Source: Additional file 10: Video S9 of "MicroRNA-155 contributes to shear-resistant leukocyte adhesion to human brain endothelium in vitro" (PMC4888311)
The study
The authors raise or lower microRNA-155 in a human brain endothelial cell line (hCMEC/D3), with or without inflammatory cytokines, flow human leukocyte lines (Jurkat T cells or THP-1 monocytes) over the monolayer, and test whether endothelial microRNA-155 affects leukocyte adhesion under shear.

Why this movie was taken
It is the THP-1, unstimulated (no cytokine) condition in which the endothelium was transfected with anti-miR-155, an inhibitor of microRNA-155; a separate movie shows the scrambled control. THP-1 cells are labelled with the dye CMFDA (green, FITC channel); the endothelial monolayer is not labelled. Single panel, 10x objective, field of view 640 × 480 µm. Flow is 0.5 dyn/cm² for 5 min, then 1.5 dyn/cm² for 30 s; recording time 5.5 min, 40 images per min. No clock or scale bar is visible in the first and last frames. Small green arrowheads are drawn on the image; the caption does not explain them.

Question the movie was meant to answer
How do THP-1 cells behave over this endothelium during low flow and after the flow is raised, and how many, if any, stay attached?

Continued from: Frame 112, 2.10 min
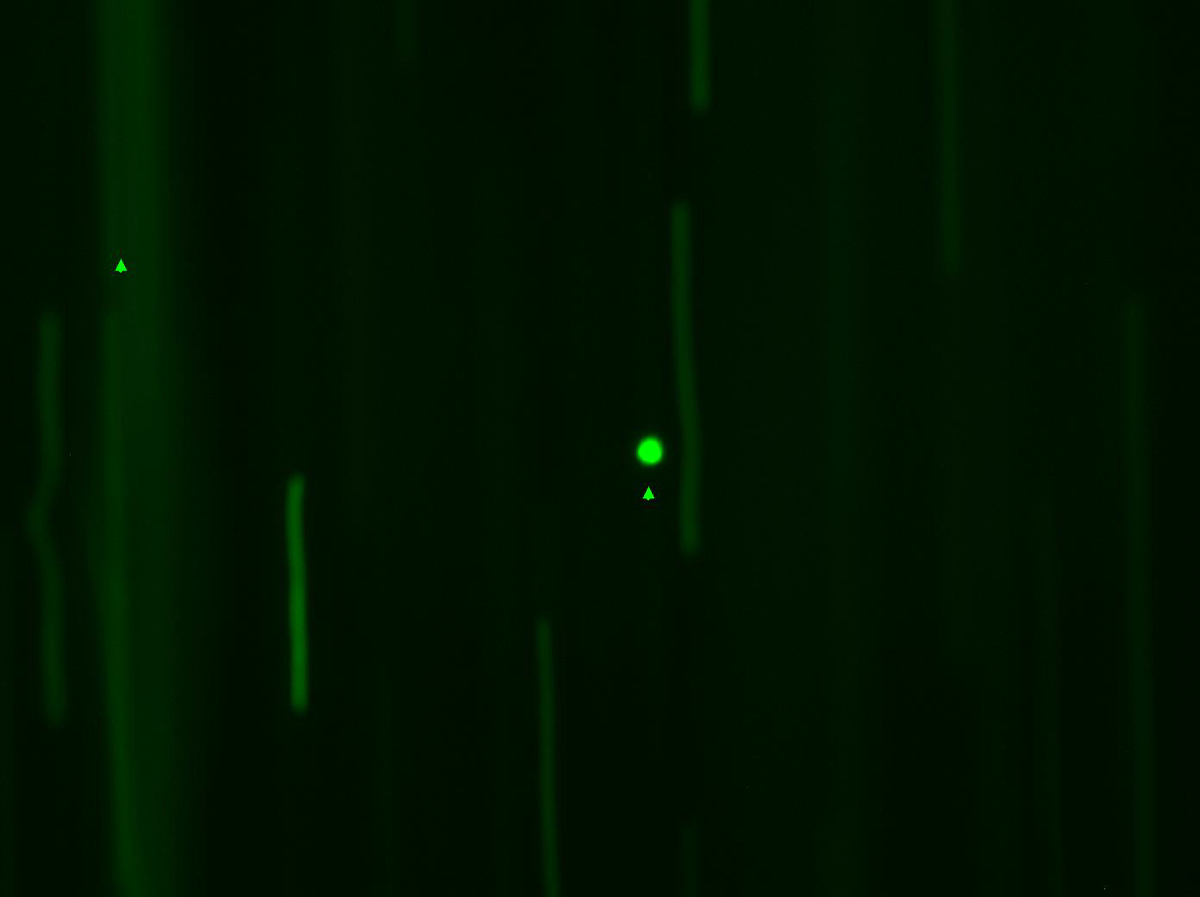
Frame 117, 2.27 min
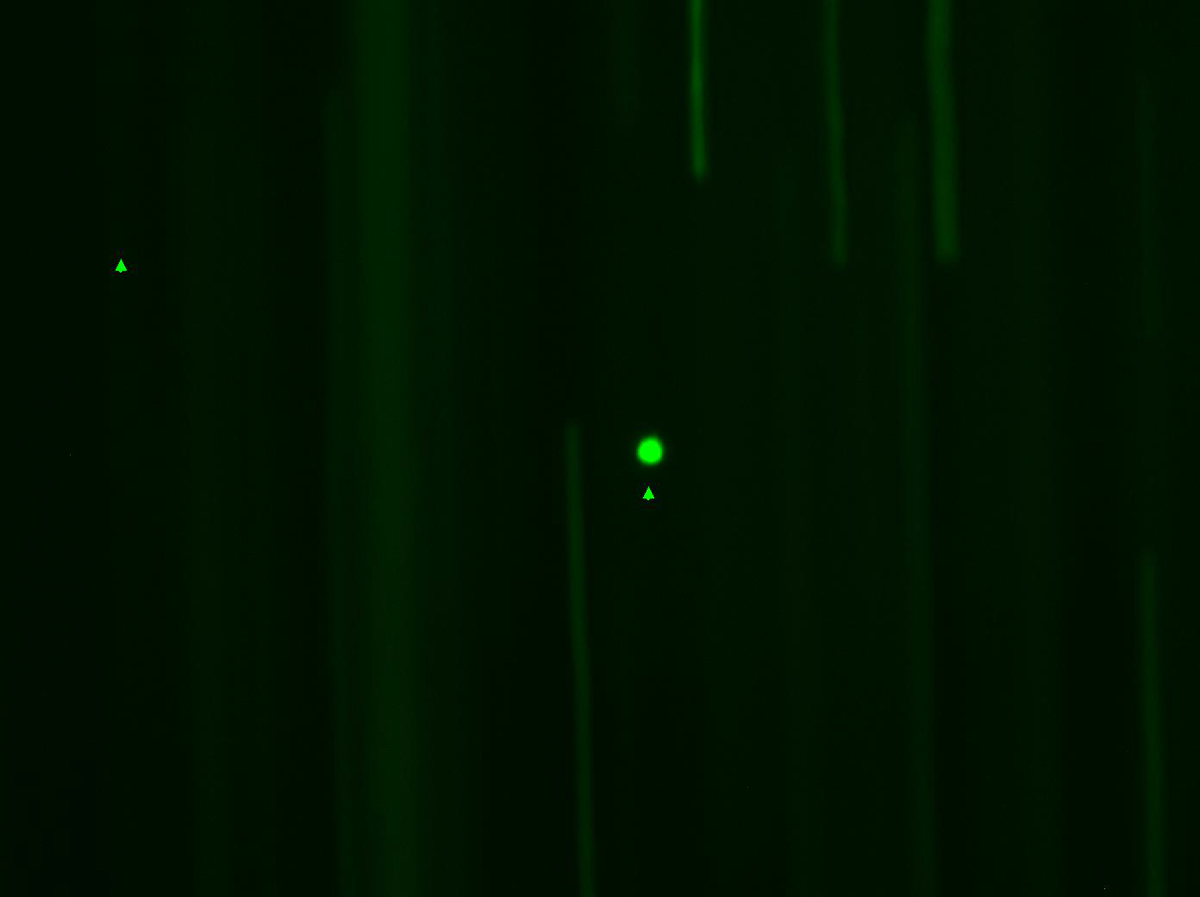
The endothelium's hold on its first monocyte now looks like firm arrest. The cell has resisted 0.5 dyn/cm² for about 12 s with no measurable displacement, whereas single selectin bonds typically last only seconds or less under force and tend to produce rolling. Several integrin bonds, perhaps VLA-4 or LFA-1 on baseline endothelial VCAM-1 or ICAM-1, are the likelier anchor. The cell stays compact and nearly round, without evident spreading or crawling, though its saturated signal would hide thin protrusions.

Flow has not slackened: complete tracks of neighbouring monocytes still span about 115–300 µm. Well over a dozen near-focus cells pass during these 10 s and none stops, including two within about 30–40 µm of the bound cell, so it is not visibly recruiting others. Capture therefore remains the exception, probably needing an unusually adhesive cell or endothelial patch. The other arrowhead is still empty, and one arrest cannot tell us what microRNA-155 inhibition does.

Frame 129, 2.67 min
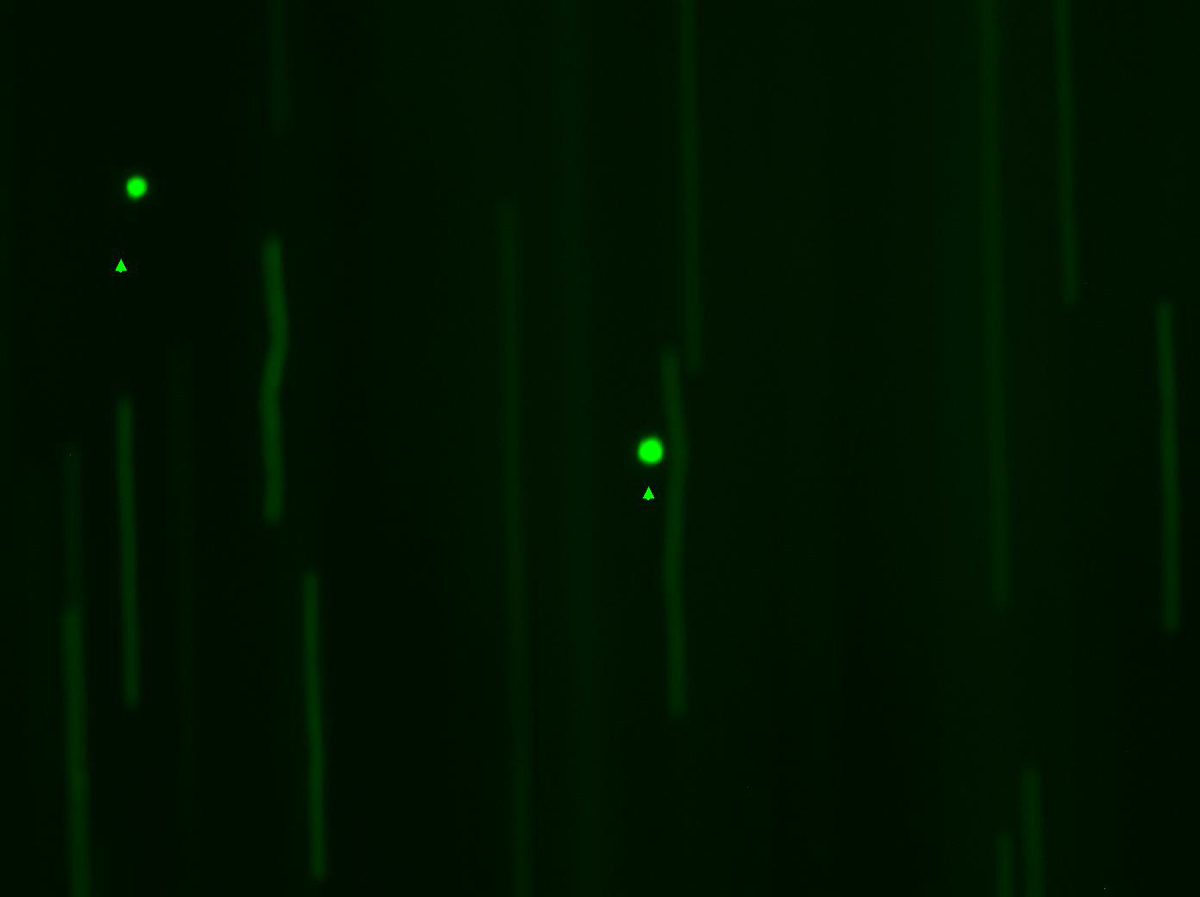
The endothelium has captured a second THP-1 monocyte, this time in the act. A passing cell's track, at least 90 µm long, ends in a compact spot within one exposure, so the cell went from near free flow to almost stopped without visible extended rolling. This also gives the flow direction: from the track toward the nearby arrowhead about 40 µm downstream, which my earlier notes could not read.

The cell then slips about 6–8 µm downstream within 4 s and creeps only 2–3 µm over the next 16 s. This probably reflects a few initial bonds yielding before more, perhaps integrin-mediated, accumulate; active crawling is less likely because it stays round. The first cell has held for 36 s without measurable movement.

Most monocytes still pass. One bends around the first bound cell, nearly touching it, without being caught, so bound cells are not visibly recruiting others. Two captures on unstimulated endothelium still cannot isolate the microRNA-155 effect.

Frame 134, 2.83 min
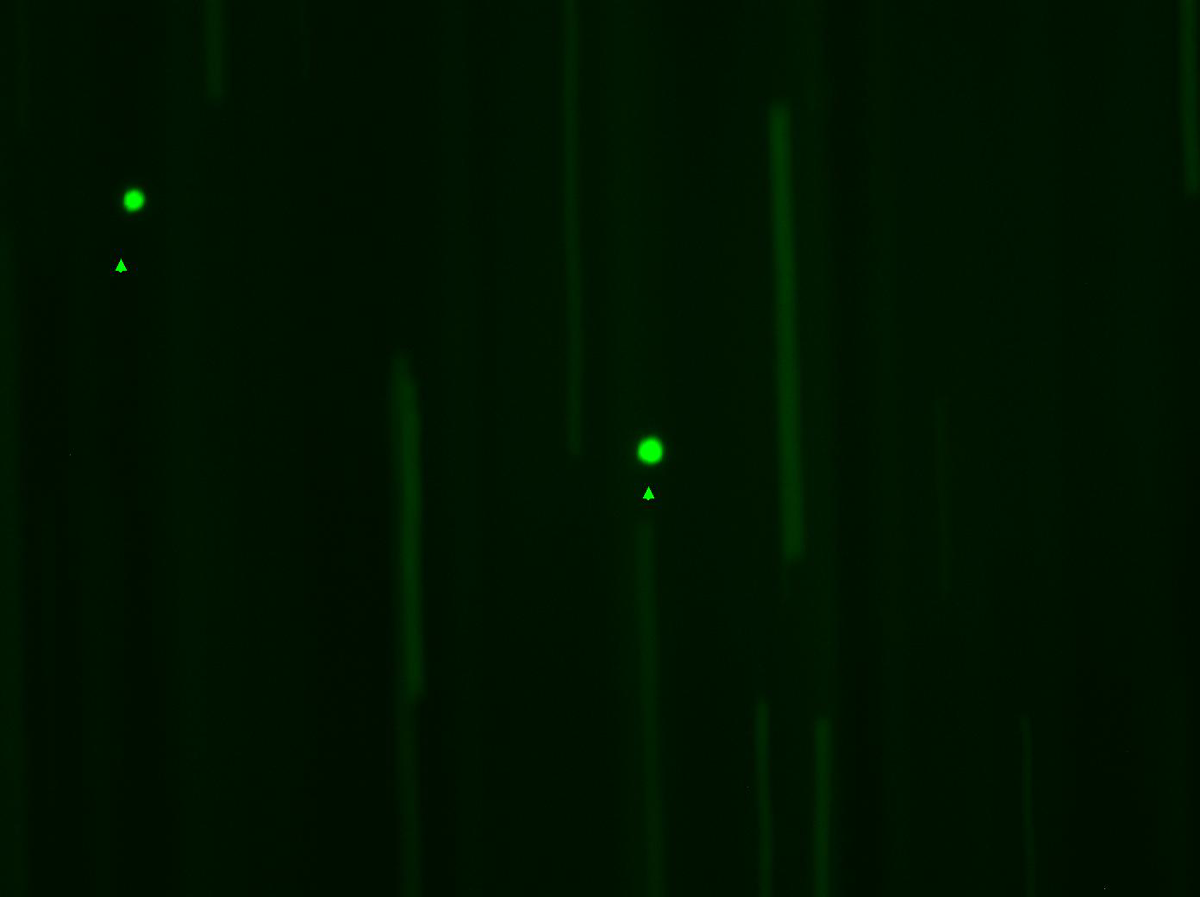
The endothelium is holding its two monocytes differently: the first remains arrested, while the second has begun to slip steadily downstream. The second moves about 7 µm in 10 s, in fairly even small steps until the last, smaller one, roughly 0.7 µm/s overall compared with under 0.2 µm/s before. This weakens my earlier suggestion that its attachment was strengthening. It probably rolls or slides very slowly, as upstream bonds break and others form downstream. That is slower than typical selectin rolling but faster than usual monocyte crawling, and its round shape and mainly downstream path also favor drag. It drifts about 1.5 µm sideways as well, so uneven bonds or surface probably steer it. Its uniform label hides any rotation.

A monocyte passing almost against it coincides with no larger jump, so a collision is not driving the slip. The first cell has held for about 46 s without measurable movement, so local bond number or strength probably differs between these cells or endothelial patches. Nothing else is captured, and the passing tracks show flow continuing.

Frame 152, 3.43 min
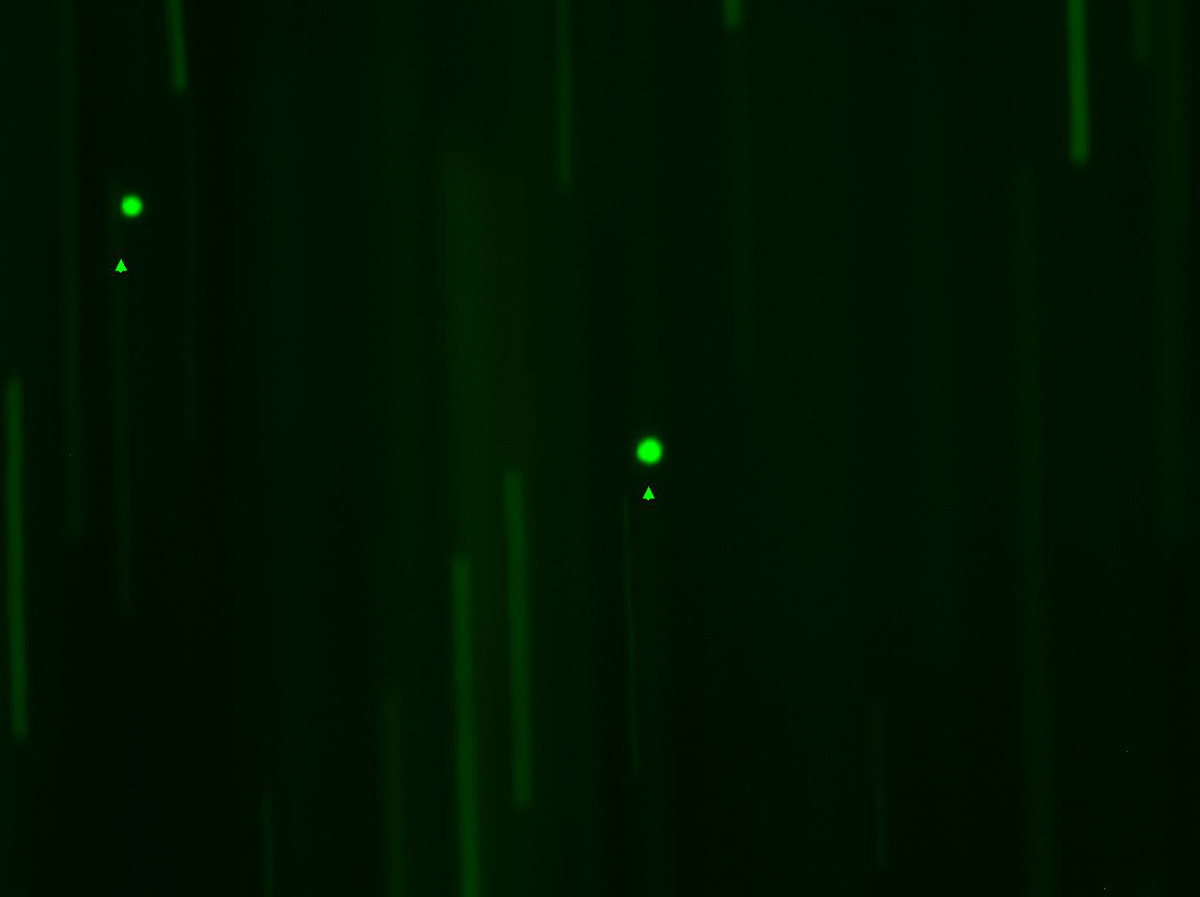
The endothelium has regained its grip on the second monocyte, whose slip slows to a very gradual creep, while the first stays firmly arrested. The second moves only about 3 µm downstream in 36 s, or 0.1 µm/s against 0.7 µm/s before, so the steady slip in my last note was a temporary phase. Flow drag has not clearly eased, since passing tracks still span about 180–190 µm; more or longer-lived bonds, perhaps integrins on ICAM-1 or VCAM-1, or a stickier patch of endothelium, could explain the slowing.

A third monocyte may have been held very briefly at 3.27 min, about 30 µm to the side of the second. Its track begins in a compact bright spot and then runs about 100 µm downstream within one exposure, so the cell was probably almost still before it let go. It is absent from the images before and after.

The first monocyte has held for about 82 s, and another passes against or just over it without dislodging it. At this shear, cells this size should each feel roughly 50–80 pN of drag, a load that tripling the flow will test. No third monocyte stays, so adhesion remains rare, but the microRNA-155 effect still needs the control.

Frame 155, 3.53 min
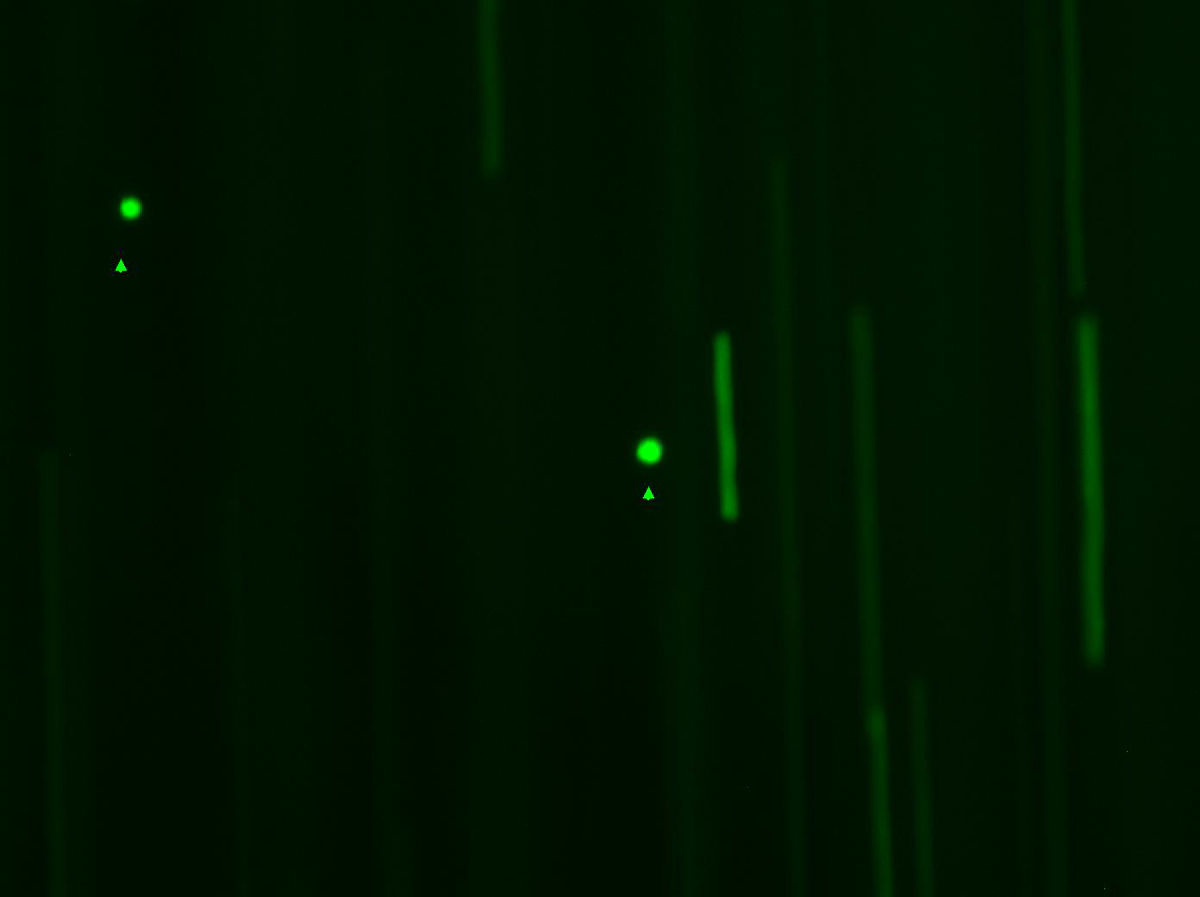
The endothelium keeps both monocytes attached at low flow and captures no third. The first cell has now held for about 88 s without measurable movement; the second shifts only about 1 µm downstream over these 6 s, continuing its slow creep. Both stay round, so there is still no evident spreading or active crawling.

Some passing monocytes are travelling unusually slowly. One complete track downstream of the second cell spans only about 75 µm, with a slightly brighter stretch midway that could be a moment of slowing by a short-lived tether, though an uneven surface or an overlapping cell could also explain it. Another, about 40 µm to the side of the first cell, spans roughly 100 µm, against about 185 µm for a neighbour in the same image, and is evenly bright. Cells skimming the wall move slowest, so these probably had good access to the endothelium, yet neither stayed. Surface contact alone is apparently not enough for arrest, which fits sparse baseline ligands or poorly activated monocyte integrins.

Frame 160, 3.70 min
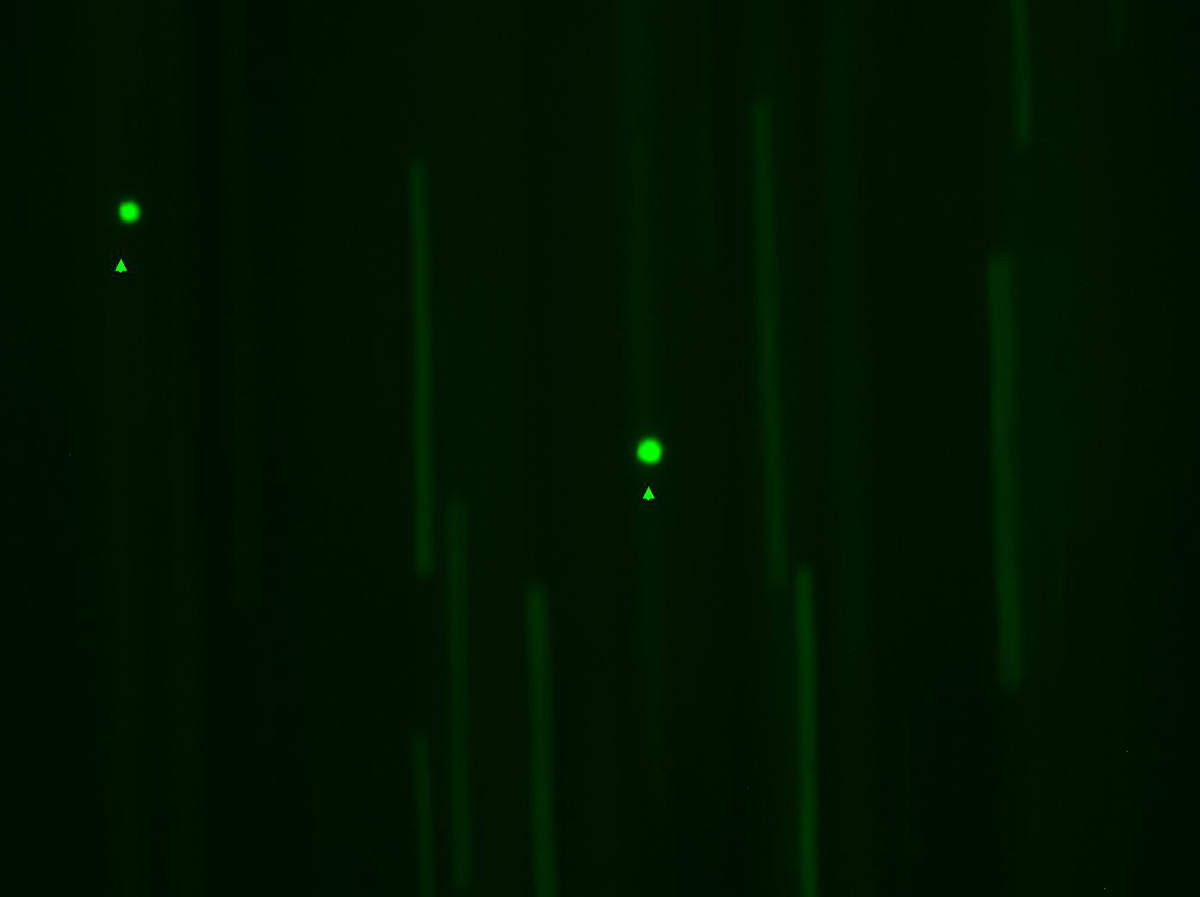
The endothelium keeps both monocytes and captures no third at low flow. The first has now held for about 98 s without measurable movement. The second creeps about 2 µm further downstream in 10 s, still round, so drag slowly working against bonds that break and re-form remains likelier than crawling.

The slow cell that skimmed past beside the first monocyte was probably not caught. A similarly bright track in the same lane appears about 250 µm downstream in the next image, 1.5–2 s later. If it is the same cell, it travels roughly 130–170 µm/s, too fast for typical rolling. It also suggests each exposure lasts only 0.6–0.8 s, so my earlier minimum speeds were low: complete tracks now spanning 205–260 µm mean about 260–430 µm/s, close to free near-wall flow.

One monocyte passes within about 15 µm of the first bound cell, and a fainter one appears to pass over it. Neither dislodges it nor stops.

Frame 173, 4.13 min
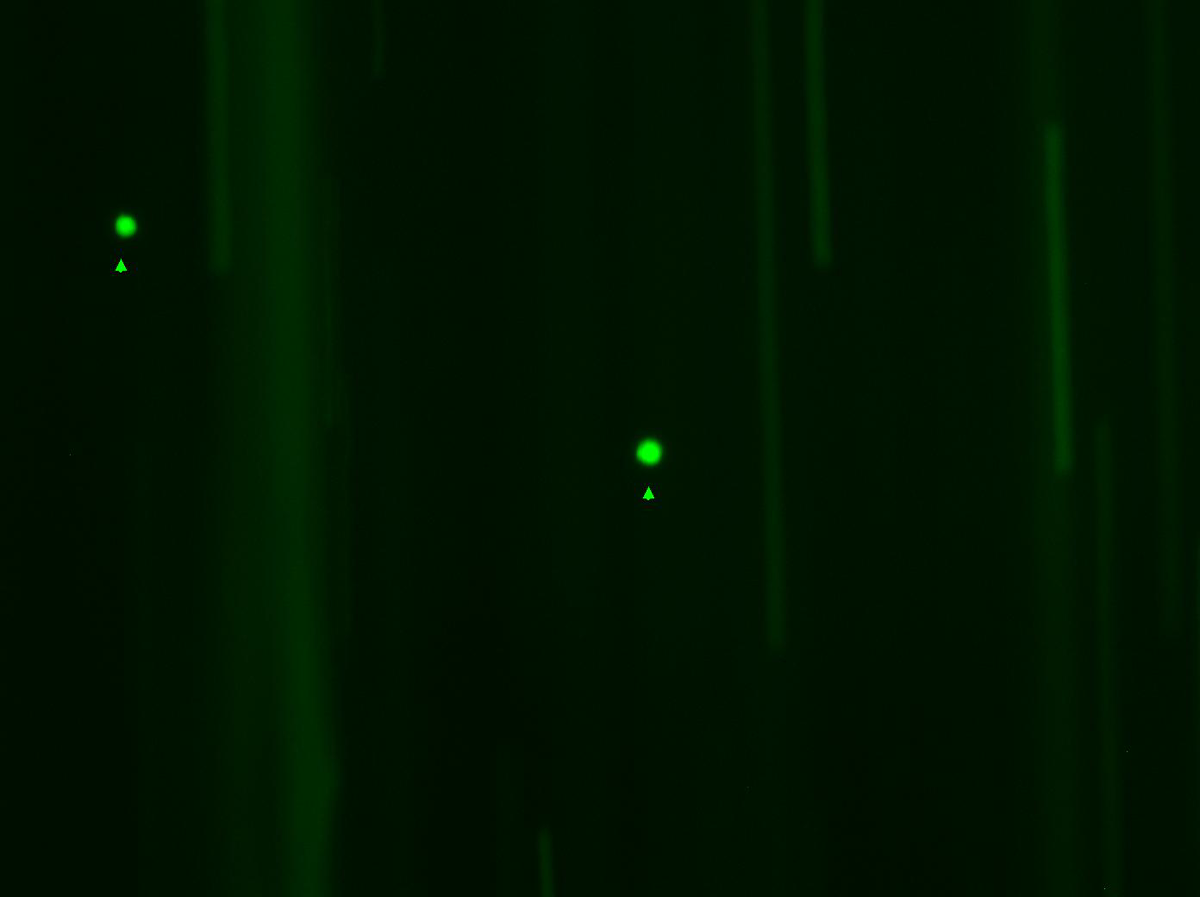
The endothelium is losing some of its grip on the second monocyte while the first stays arrested. After barely moving for about 4 s, the second slides roughly 7 µm downstream in about 22 s, near 0.33 µm/s. That is faster than its recent creep but half its earlier fastest slip, with no detachment. Its bonds probably keep breaking upstream and re-forming downstream in changing numbers. It also drifts about 2 µm sideways, in the same direction as before; uneven bonds or surface could steer it, and slow crawling is harder to exclude, although it stays round.

A passing monocyte far to the side of both probably tethers briefly at 3.80 min. Its track of about 220 µm contains a compact knot more than twice as bright as the stretches either side, as if the cell paused for up to about 0.2 s and was carried on in the same exposure. Two tracks meeting end to end are possible, but their summed brightness would fall short. No cell remains there in the next image.

The first cell has now held for just over two minutes, and at least one monocyte passes against or over it without stopping. No third monocyte is captured, so arrest remains rare despite repeated close passes.

